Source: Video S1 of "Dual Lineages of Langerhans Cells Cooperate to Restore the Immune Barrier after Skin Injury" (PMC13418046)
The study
The authors make 1 mm full-thickness punch wounds in the dorsal ear skin of mice and use intravital multiphoton imaging in live, anaesthetised animals to study how Langerhans cells (LCs), resident immune cells of the epidermis, behave after injury.

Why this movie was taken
It is part of the basic description of the wounded epidermis, 2 days post-wound induction (PWI), in Lang-EGFP; K14-H2B-mCherry reporter mice with no drug treatment. Red: epithelial nuclei (H2B-mCherry). Green: LC cytoplasm (EGFP). Blue: dermal collagen (second-harmonic signal, SHG). Top panel: x-y view; dashed line, initial wound boundary, with the wound to its left. Bottom panel: x-z view; solid line, basal membrane separating epidermis from dermis. The ruler gives distance from the wound in mm (0 to beyond 0.6). The printed clock runs from 0 to 6 h; the methods state 4 min intervals for time-lapse stacks.

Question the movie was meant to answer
What do LCs and epithelial cells do over 6 h at different distances from the wound, and does any movement have a preferred direction?

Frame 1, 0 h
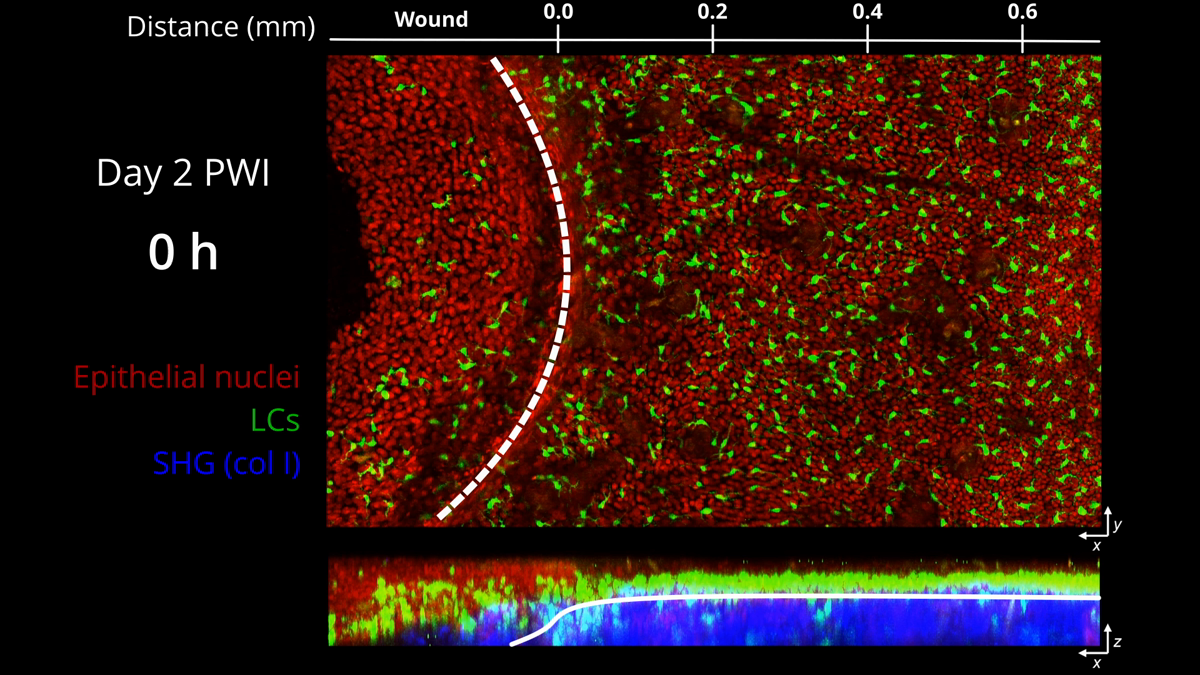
Mouse ear epidermis is a thin, stratified sheet of keratinocytes on a basement membrane, and Langerhans cells (LCs) are wedged among them. In intact skin LCs are spaced fairly evenly and mostly stay put, extending and retracting dendrites to sample their surroundings, while keratinocytes hold them in place partly through E-cadherin. A wound disrupts this arrangement: keratinocytes at the margin migrate in to close the gap, and LCs may stay, be carried along, crawl or leave. The movie tests which of these happens, and whether distance from the wound matters.

At day 2, re-epithelialisation is well under way. H2B-mCherry nuclei already extend far past the initial boundary and end at a still-uncovered gap. Nuclei in this new epithelium look larger and more widely spaced than those far away, consistent with spread, activated keratinocytes. LCs are already inside it, but sparser and patchier than in the distant epidermis, where many are dendritic. In depth, distant LCs form a narrow band above the basement membrane, whereas wound-side LCs are scattered through a thicker epithelium where collagen signal is largely missing. EGFP below the membrane could be LCs in follicles or langerin-positive dermal dendritic cells. One frame cannot show how LCs reached the new epithelium.

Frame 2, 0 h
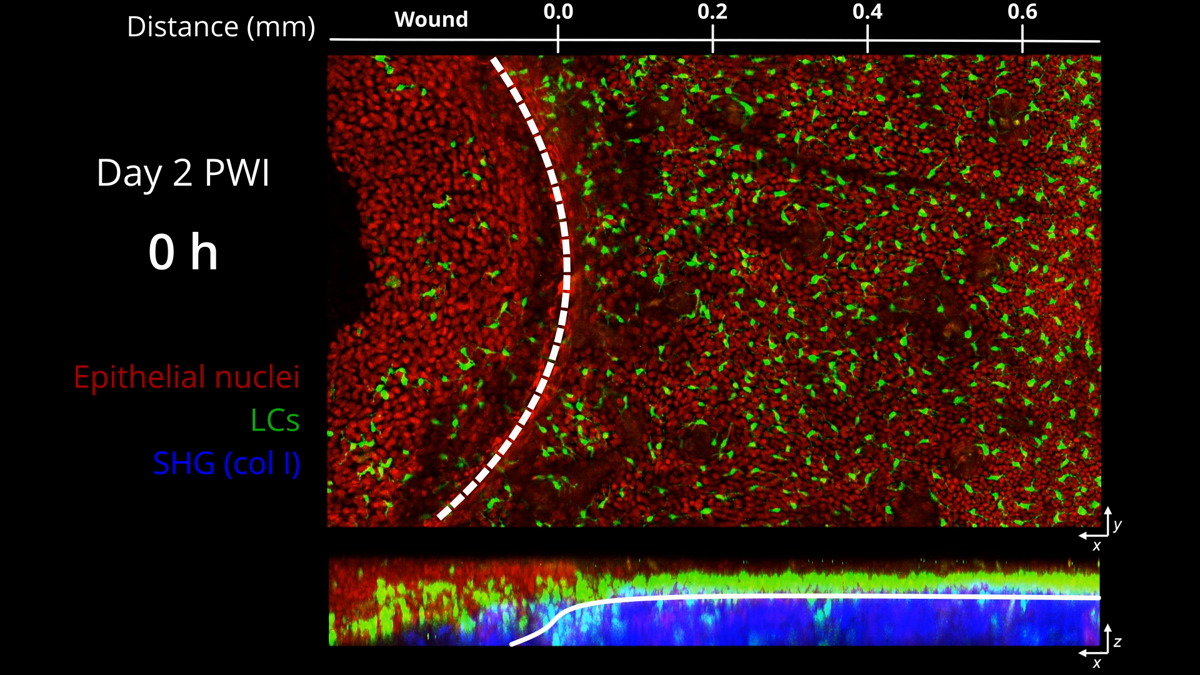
The wounded epidermis has not visibly reorganised: the clock still reads 0 h, so at most a few 4 min steps have probably passed. LCs in the new epithelium keep their positions, and individual dendritic cells can be matched one to one. Any differences in their processes or brightness are too slight to distinguish from small shifts in focus. Keratinocyte nuclei and the edge of the uncovered gap also stay in place.

The stillness argues against fast, amoeboid crawling by most LCs, the kind T cells or neutrophils can show at several micrometres per minute. It does not rule out slower movement. A keratinocyte sheet closing a wound would probably advance too little in minutes to show here, and LCs carried with it would look just as still. Telling passive transport from active crawling will require seeing, over hours, whether LCs keep or change their neighbouring nuclei.

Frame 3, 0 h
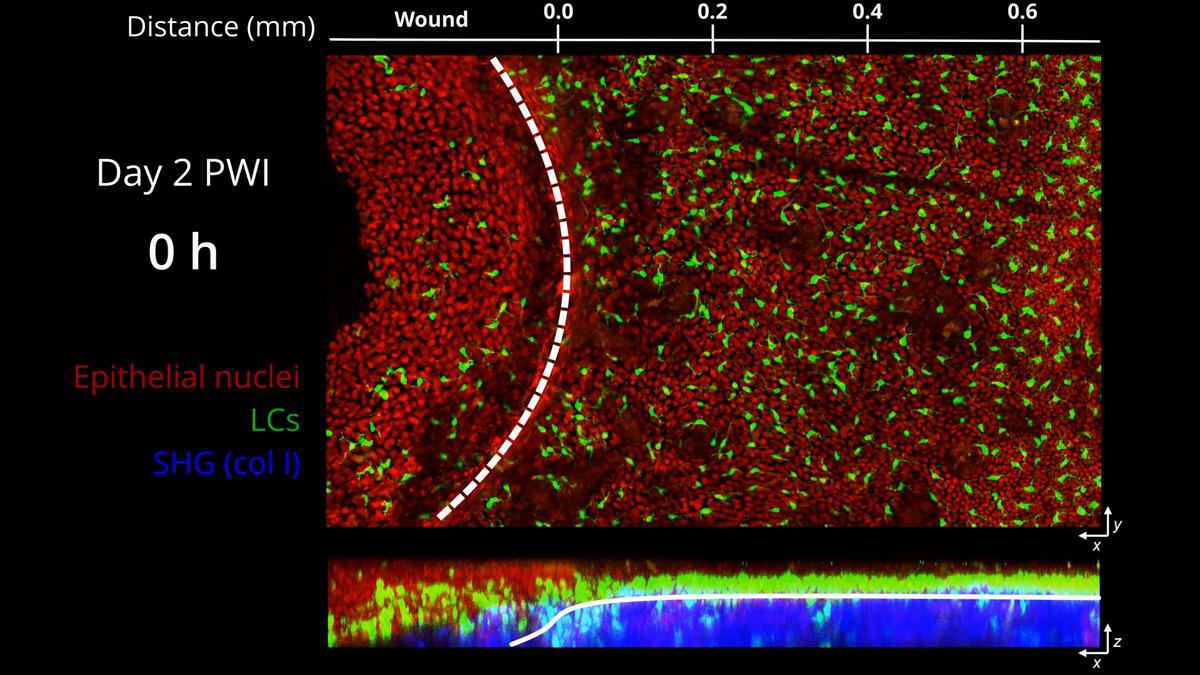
The wounded epidermis still shows no net rearrangement, and the clock still reads 0 h. LCs on both sides of the initial boundary keep their places among the surrounding H2B-mCherry nuclei, and the clustered LCs in the new epithelium neither spread apart nor advance clearly toward the uncovered gap. The slight offsets in the new epithelium, at most a few micrometres, are too small to separate from residual tissue motion in a live ear. Small changes in LC outlines could be dendrites probing between keratinocytes, but thin processes also drift in and out of focus.

So LCs at this stage are not behaving like a population streaming rapidly to the wound, although this interval is too short to exclude slow migration. The LCs already in the new epithelium are probably still lodged between keratinocytes, so any slow advance of the sheet could carry them along. The frames do not yet show such an advance, or any preferred direction.

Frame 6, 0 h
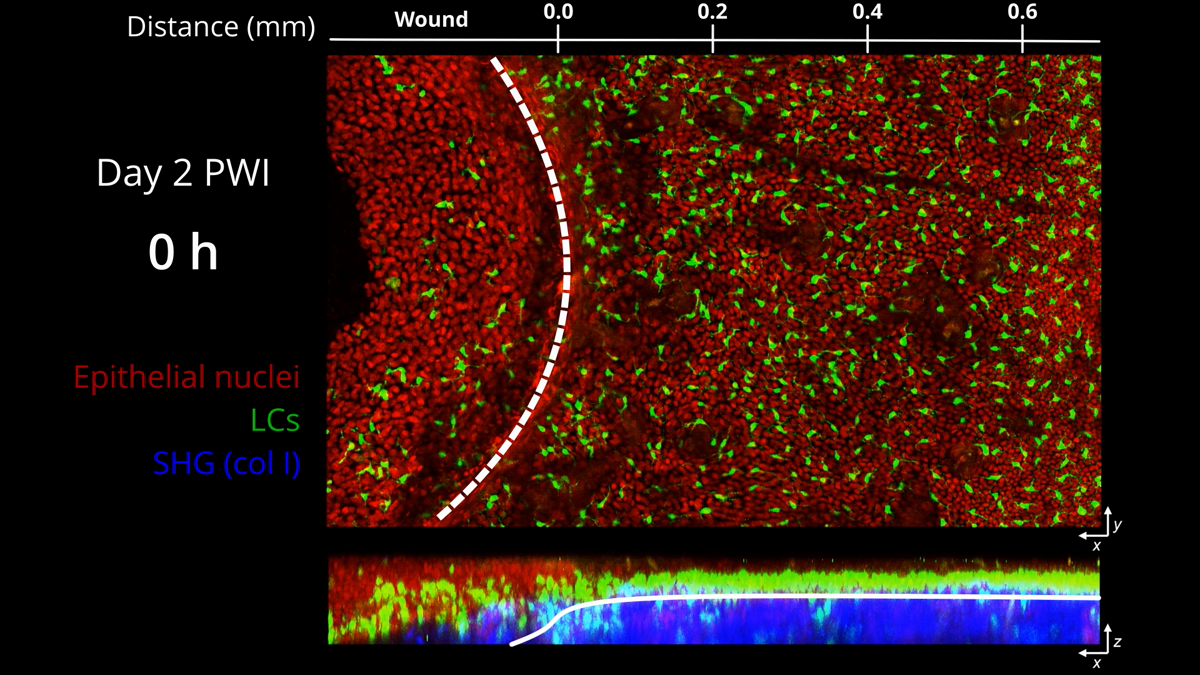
The wounded epidermis is still almost static over about 15 min, but the small changes that do appear are mostly on the wound side and mostly point into the wound. Averaged over several hundred H2B-mCherry nuclei, the new epithelium shifts by only about 0.6 µm toward the uncovered gap. LCs within it shift by about 1 µm, roughly four in five toward the gap, while staying in the same local groups. One near the middle of this region goes from a compact, elongated shape to a more branched one, probably by remodelling dendrites between keratinocytes, although a small focus shift could look similar. The distant epidermis provides an internal reference and shows no matching shift, so whole-ear drift is not the explanation.

This is a first hint that the healing region moves as a sheet and takes its LCs along, but the shifts are too small to see in single cells, and soft wound tissue could also deform locally with breathing or pulse. The border of the uncovered gap has not measurably advanced. If the direction persists, sheet migration becomes the better reading.

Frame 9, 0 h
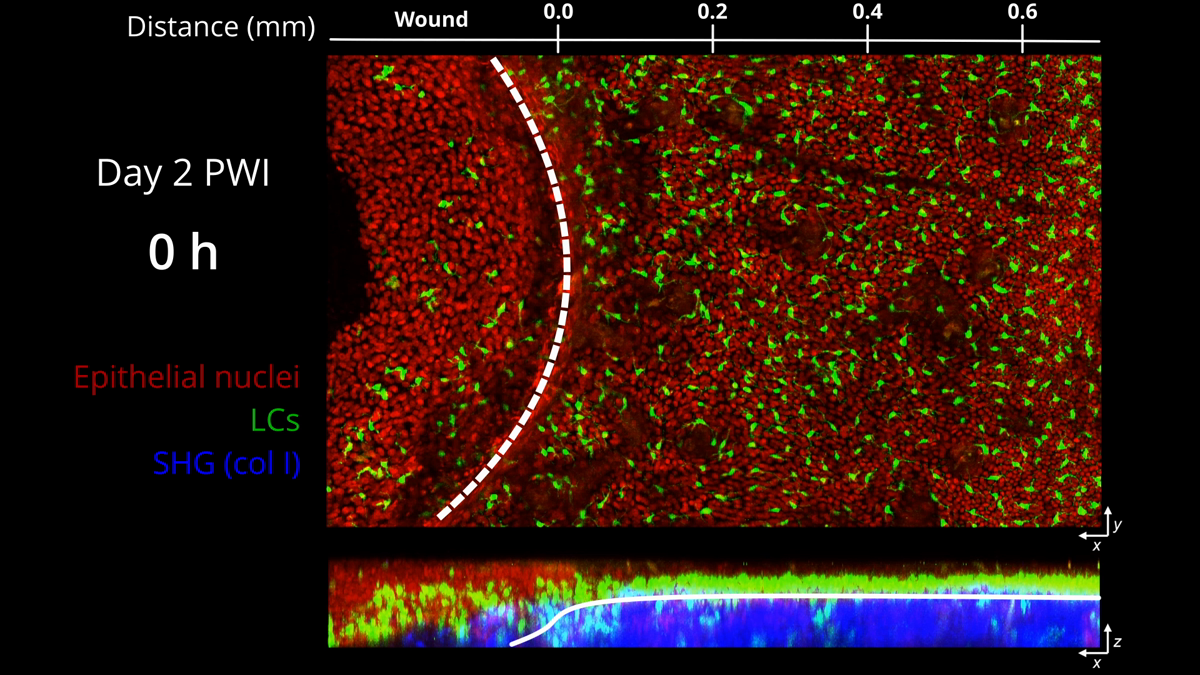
The epidermis now shows a gradient: the new epithelium creeps toward the uncovered gap while the distant epidermis holds as a stable sheet. Over about 15 min, nuclei in the new epithelium again shift by roughly 0.7 µm, more than three quarters of them toward the gap, and LCs there shift by about 1 µm with a similar bias. Beyond 0.2 mm, individual LCs keep their cell bodies, main dendrites and neighbouring H2B-mCherry nuclei, perhaps held by adhesion to keratinocytes. The LC band and the collagen beneath it shift slightly together in depth, so this is tissue settling rather than LCs leaving the epidermis.

The wound's influence also shows in nuclear packing. Neighbouring nuclei are about 9–10 µm apart beyond 0.5 mm, 11–12 µm at 0.1–0.3 mm and more than 12 µm in the new epithelium, as expected if keratinocytes spread toward the wound, although crossing different epidermal layers could contribute. Nuclei at 0.2–0.4 mm are not clearly more elongated along the wound axis than distant ones, so this frame gives no sign of strong tension there. The border of the gap itself stays in place.

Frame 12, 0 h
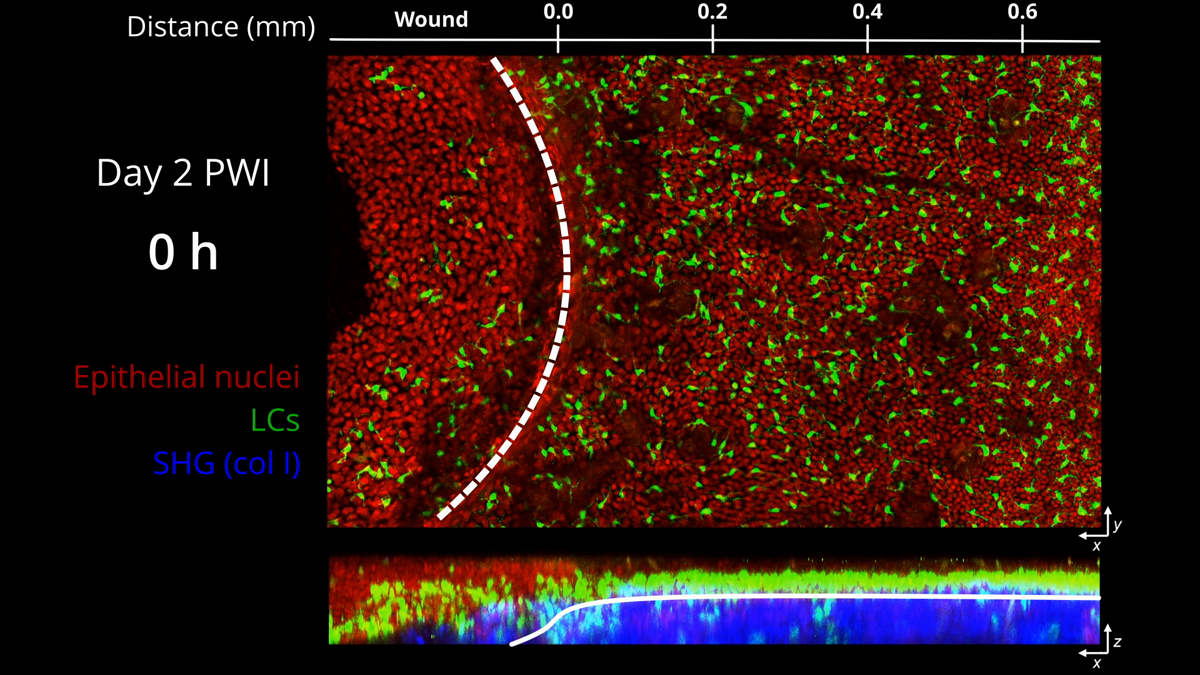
Keratinocytes in the new epithelium are migrating toward the wound as a slow, coordinated sheet, which only shows once small steps are added up. This interval alone adds about 0.3 µm. Since the start, about 55 min ago, tracked nuclei in the new epithelium have moved a median of 2.4 µm and about 95% of them toward the gap. Nuclei up to 0.2 mm outside the boundary have moved about 1 µm, and those beyond 0.4 mm not at all. In scratch wounds, basal keratinocytes near the edge move at about 3 µm per hour (PMC7723264), a similar pace.

LCs in the new epithelium have moved about 3 µm since the start, four in five of them in the same direction, so they are probably carried with their keratinocyte neighbours, with some movement of their own. From 0.2 mm outward, LCs keep their cell bodies, main dendrites and neighbouring nuclei, including those beside gaps in the nuclear layer that are probably hair follicles. A tight LC group about 0.3 mm out changes outline slightly but does not disperse. In depth, the LC band and collagen rise together by a few micrometres, so this is the ear moving, not LCs changing layer. The border of the gap has not advanced, so cells move up behind it.

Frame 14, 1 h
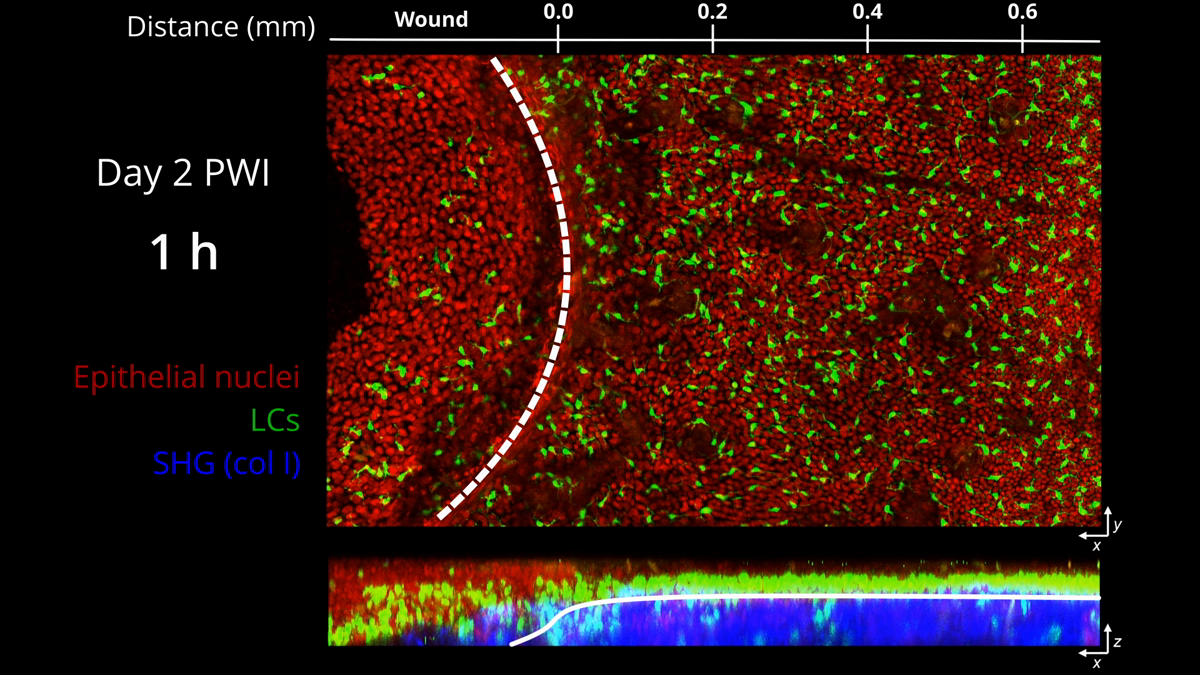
The epidermis changes too little to see in this interval, because its movement is slow: over about 10 min, nuclei in the new epithelium shift by roughly 0.4 µm, about three quarters of them toward the gap. LCs in the new epithelium, including the loose group nearest the initial boundary, keep their places among the H2B-mCherry nuclei apart from shifts of about a micrometre with the same bias, and any changes in their dendrites are close to the frame-to-frame flicker. The distant LCs, the LC band above the basement membrane and the border of the uncovered gap hold position.

The clock now reads 1 h and advances in whole-hour steps, which puts frames about 5 min apart. At the 2–3 µm per hour seen so far, a single interval like this can only fit the earlier trend, not prove it. Fast crawling by most LCs remains unlikely. Gradual carriage with the keratinocyte sheet is now the best explanation for their shared direction, while slow crawling of individual LCs within the sheet could add to it.

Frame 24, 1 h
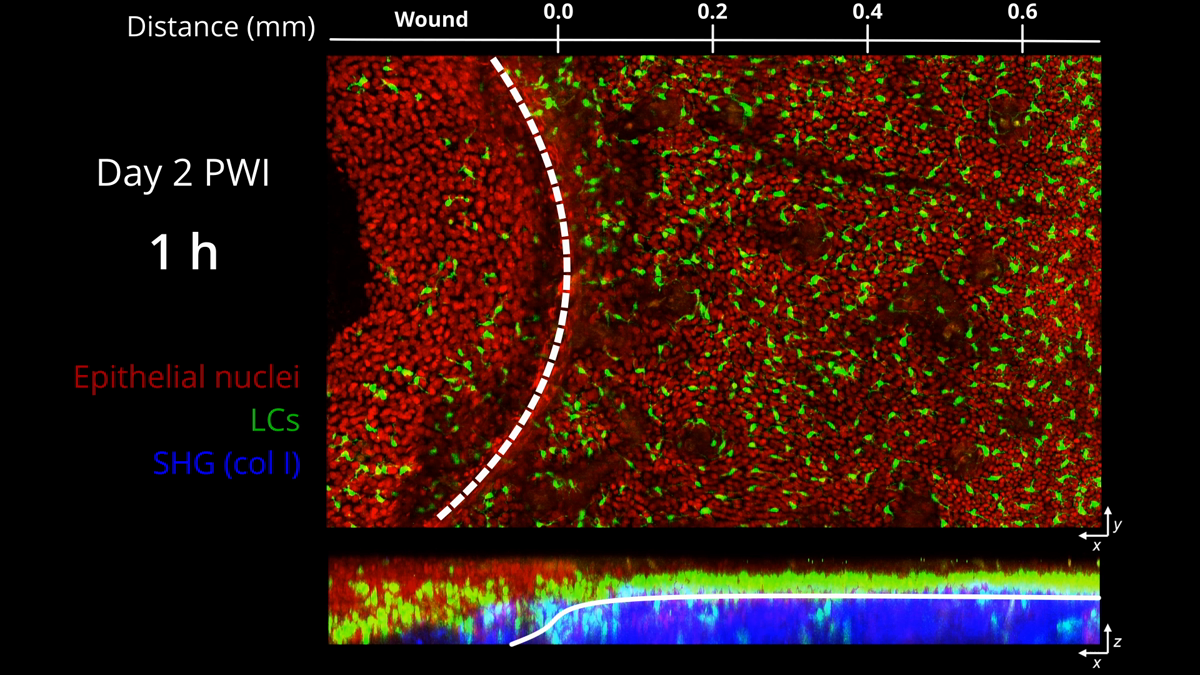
LCs in the new epithelium are both carried and mobile: the keratinocyte sheet moves toward the wound, and LCs change shape and place within it. Over about 50 min, nuclei in the new epithelium advance a median of 2.4 µm, more than nine in ten toward the gap, and LCs there advance about 3 µm, five in six in that direction. LCs spread more than nuclei do. Their median net shift is about 4.5 µm, and roughly one in ten moves more than 10 µm, which carriage by the sheet cannot explain. Several wound-side cells, including elongated ones between the gap and the initial boundary, also alter their outlines, probably by extending and retracting dendrites between loosened keratinocytes. In mouse wounds, migrating keratinocytes do lose adherens junctions and E-cadherin (PMC4660216).

The flow fades with distance. Keratinocytes within 0.2 mm of the boundary move about 1 µm, those beyond 0.4 mm do not move, and distant LCs keep their cell bodies, spacing and layer, with no sign of being drawn in or leaving through the dermis. Nuclei nearest the gap move about half as far as those behind them, and the border itself stays put, so the visible layer is crowding up behind a fixed edge or passing beneath it.

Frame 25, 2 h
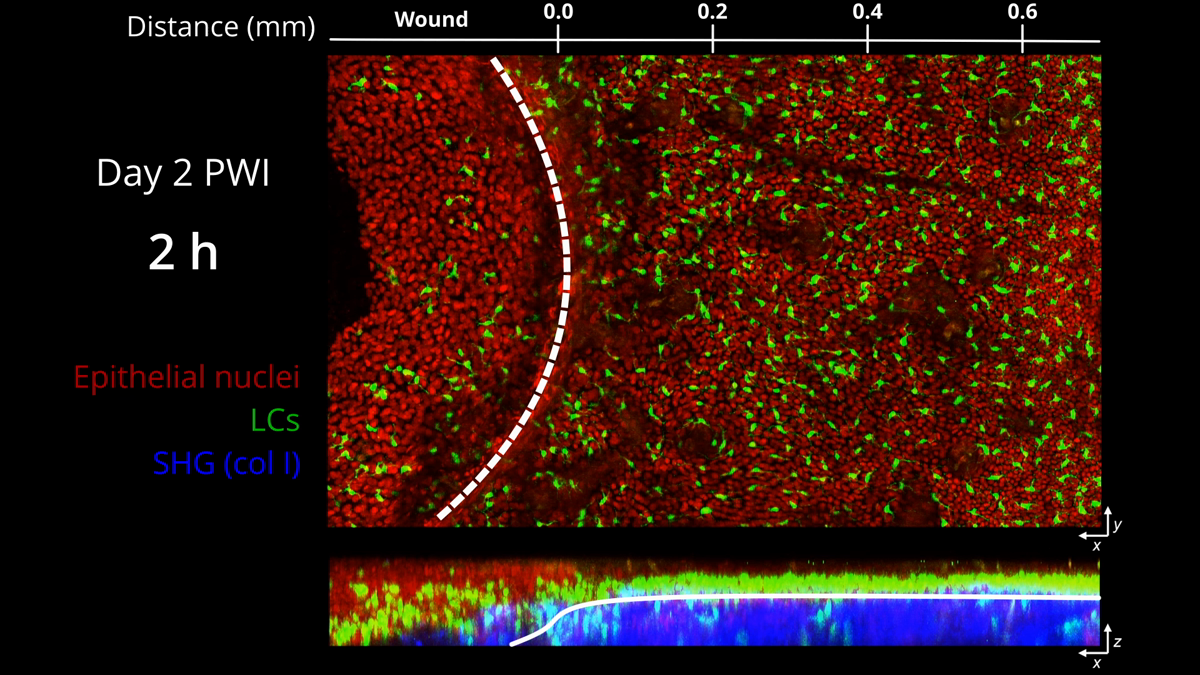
The wounded epidermis holds its arrangement over this single step of about 5 min, with LCs still seated among the same keratinocytes. In the new epithelium, a short row of LCs and a tight pair nearby keep their order and spacing, and the cluster just outside the initial boundary stays together. A few wound-side LCs change outline and shift by a few micrometres, in no common direction, which fits dendrites remodelling around the cell body, though focus changes may contribute. LCs beyond 0.2 mm also stay put, and the layering in depth is unchanged.

Keratinocyte nuclei do not measurably advance, as expected: at 2–3 µm per hour the sheet should move only about 0.2 µm in this time. The stillness therefore neither interrupts nor adds to the slow inward flow. It does show that LCs are not streaming independently toward the gap at speeds that would carry them past several keratinocytes in minutes.

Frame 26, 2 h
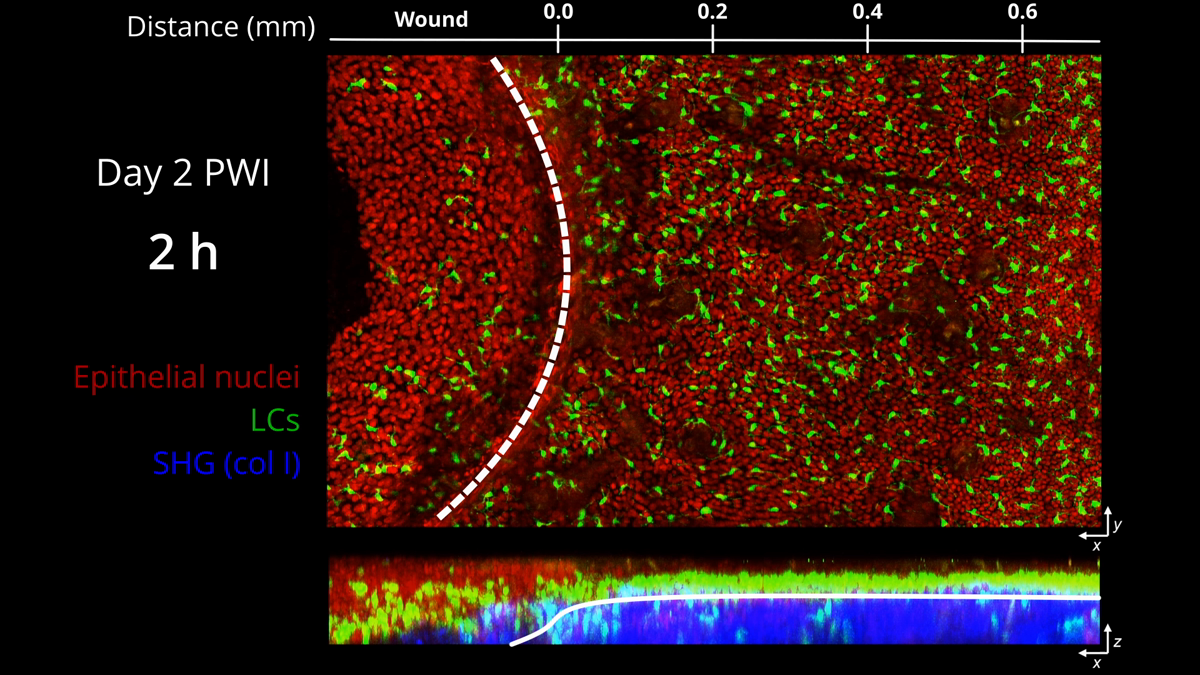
LCs in the new epithelium keep adjusting their shape without moving off in this 5 min step. In the loose group between the uncovered gap and the initial boundary, a few processes change outline and cell bodies shift by at most a few micrometres in differing directions. The short row of LCs, the tight pair beside it and the chain deeper in the new epithelium keep their order and spacing. This fits dendrite remodelling between keratinocytes, although focus changes could account for some of it. Just outside the boundary, the LC cluster stays together, and the depth view shows no LC band thinning or net descent into the dermis.

Comparison with the start separates anchoring from carriage. Over the two hours so far, almost all tracked nuclei in the new epithelium have moved toward the gap, by a median of about 5 µm, and LCs there have moved about 6–7 µm, 85% of them in the same direction. LCs are therefore not fixed in place: they are travelling into the wound with the keratinocyte sheet, probably with some crawling of their own. The border of the gap has not moved with it.

